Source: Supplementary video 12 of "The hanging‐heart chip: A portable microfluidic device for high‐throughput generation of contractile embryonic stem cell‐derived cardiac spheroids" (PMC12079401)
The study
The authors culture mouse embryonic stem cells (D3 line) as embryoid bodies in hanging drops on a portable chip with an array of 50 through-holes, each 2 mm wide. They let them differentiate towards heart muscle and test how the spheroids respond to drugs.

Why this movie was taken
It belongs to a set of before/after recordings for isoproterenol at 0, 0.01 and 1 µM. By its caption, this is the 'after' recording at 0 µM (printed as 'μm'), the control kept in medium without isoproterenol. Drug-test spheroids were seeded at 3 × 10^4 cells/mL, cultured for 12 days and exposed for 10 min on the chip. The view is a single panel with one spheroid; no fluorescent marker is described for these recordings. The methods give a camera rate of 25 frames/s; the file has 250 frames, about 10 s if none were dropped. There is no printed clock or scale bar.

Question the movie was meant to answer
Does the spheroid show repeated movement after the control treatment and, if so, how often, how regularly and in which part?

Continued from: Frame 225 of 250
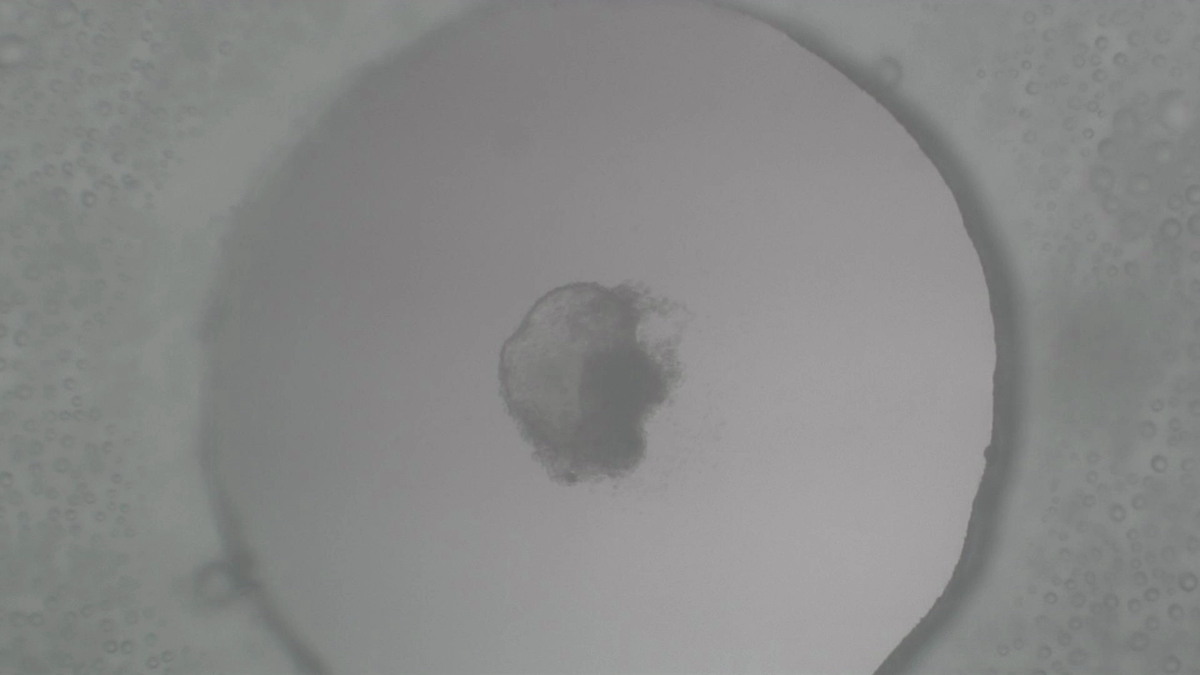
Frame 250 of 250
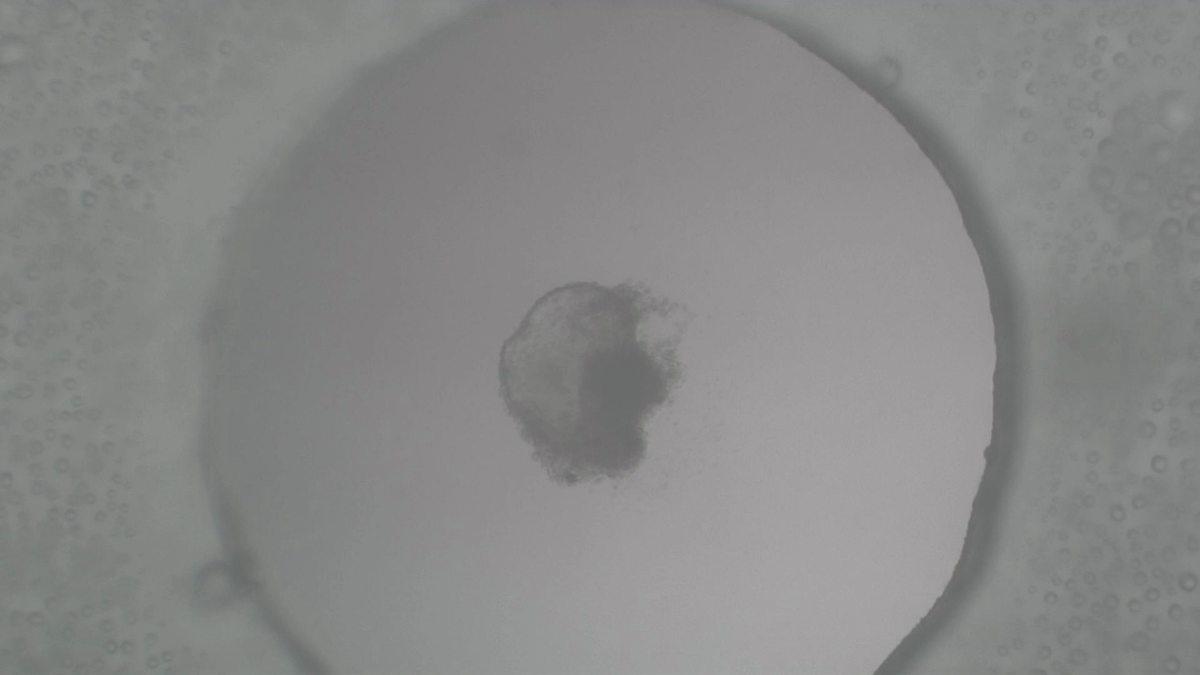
The embryoid body is still beating as the recording ends. It completes the contraction under way at frame 225, which peaks at frame 226, and beats again at frame 245 (about 9.0 and 9.8 s), 0.76 s apart. By frame 250 the tissue beside the pale gap has largely recoiled. The last two pulls, about 2.2 to 2.4 µm, lie at the lower end of the range seen before, too small a difference to call fatigue.

This makes 13 beats in 10 s. The mean interval is 0.79 s, or about 1.27 per second (76 per minute) at the stated camera rate, and every interval lies between 0.76 and 0.80 s. The strongest movement is always in the tissue between the cyst-like lobe and the pale gap, directed toward the dense mass.

This control body therefore has functional, spontaneously paced muscle after its time in medium without isoproterenol. Which cells pace it, and whether the dense core itself contracts, would need calcium imaging.

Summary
The embryoid body is a mixed aggregate grown from mouse embryonic stem cells, and it contains muscle that beats on its own. In such bodies generally, pacemaker-like cardiomyocytes depolarise spontaneously, gap junctions spread the excitation, and released calcium drives shortening that pulls passive neighbours. Isoproterenol can speed this rhythm through β-adrenergic receptors, but this control received none, so the beating is intrinsic.

A translucent, thin-rimmed lobe, probably a cyst, joins a dense mass with a frayed edge. On each beat the tissue between the lobe and the pale gap is pulled about 2 to 3 µm toward the dense mass, and the dense edge and far pole move up to about 1 µm the other way. Nearby frayed cells are dragged along, and the outer cyst rim moves outward by about half a micrometre. The pull lasts about 0.1 s at half height, then recoils fully. Beneath it the body turns very slowly, by about 0.2°, in its drop. A lighting fluctuation of similar rate crosses the cell-free medium, but it slips out of step with the beats, and the chip does not move with them.

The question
Yes, the spheroid shows repeated movement. It beats 13 times, at frames 8, 27, 47, 67, 87, 107, 127, 146, 166, 186, 206, 226 and 245. The mean interval is 0.79 s, about 1.27 beats per second or 76 per minute if the stated 25 frames per second holds. The rhythm is regular: every interval is 19 or 20 frames, the limit of the camera's timing. The strongest movement is in the tissue beside the pale gap, directed toward the dense mass. The opaque core is too featureless to follow, so the contracting cells are only probably located at or near that junction. The matching "before" recording shows the same body beating at about 1.27 per second with a similar pull of about 2.5 µm, so the control treatment changed neither visibly.

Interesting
1. The body pulls toward one junction while the cyst-like rim moves little and outward. The muscle probably sits where the dense mass meets the tissue beside the gap, with the lobe as passive, fluid-filled wall. I am confident of the movement pattern, less of which cells shorten. Sections stained for cardiac troponin T, with laminin and the endoderm markers GATA4 and SOX17, would test it.

2. Opposite sides of the body move within the same 0.04 s frame. This could mean fast electrical coupling or simply a mechanical pull from one small patch. The timing is clear at this frame rate, but its cause is a guess. Fast calcium imaging, with and without a gap-junction blocker, would separate these and locate the pacemaker.

3. Frayed cells border a pale space beside the strongest movement. They could come from a ruptured small cyst, cell death, handling, or repeated tugging on weakly attached cells. The fraying is clear, but its cause is a guess. Live/dead and cleaved caspase-3 staining, with time-lapse during culture and transfer, would help separate these.

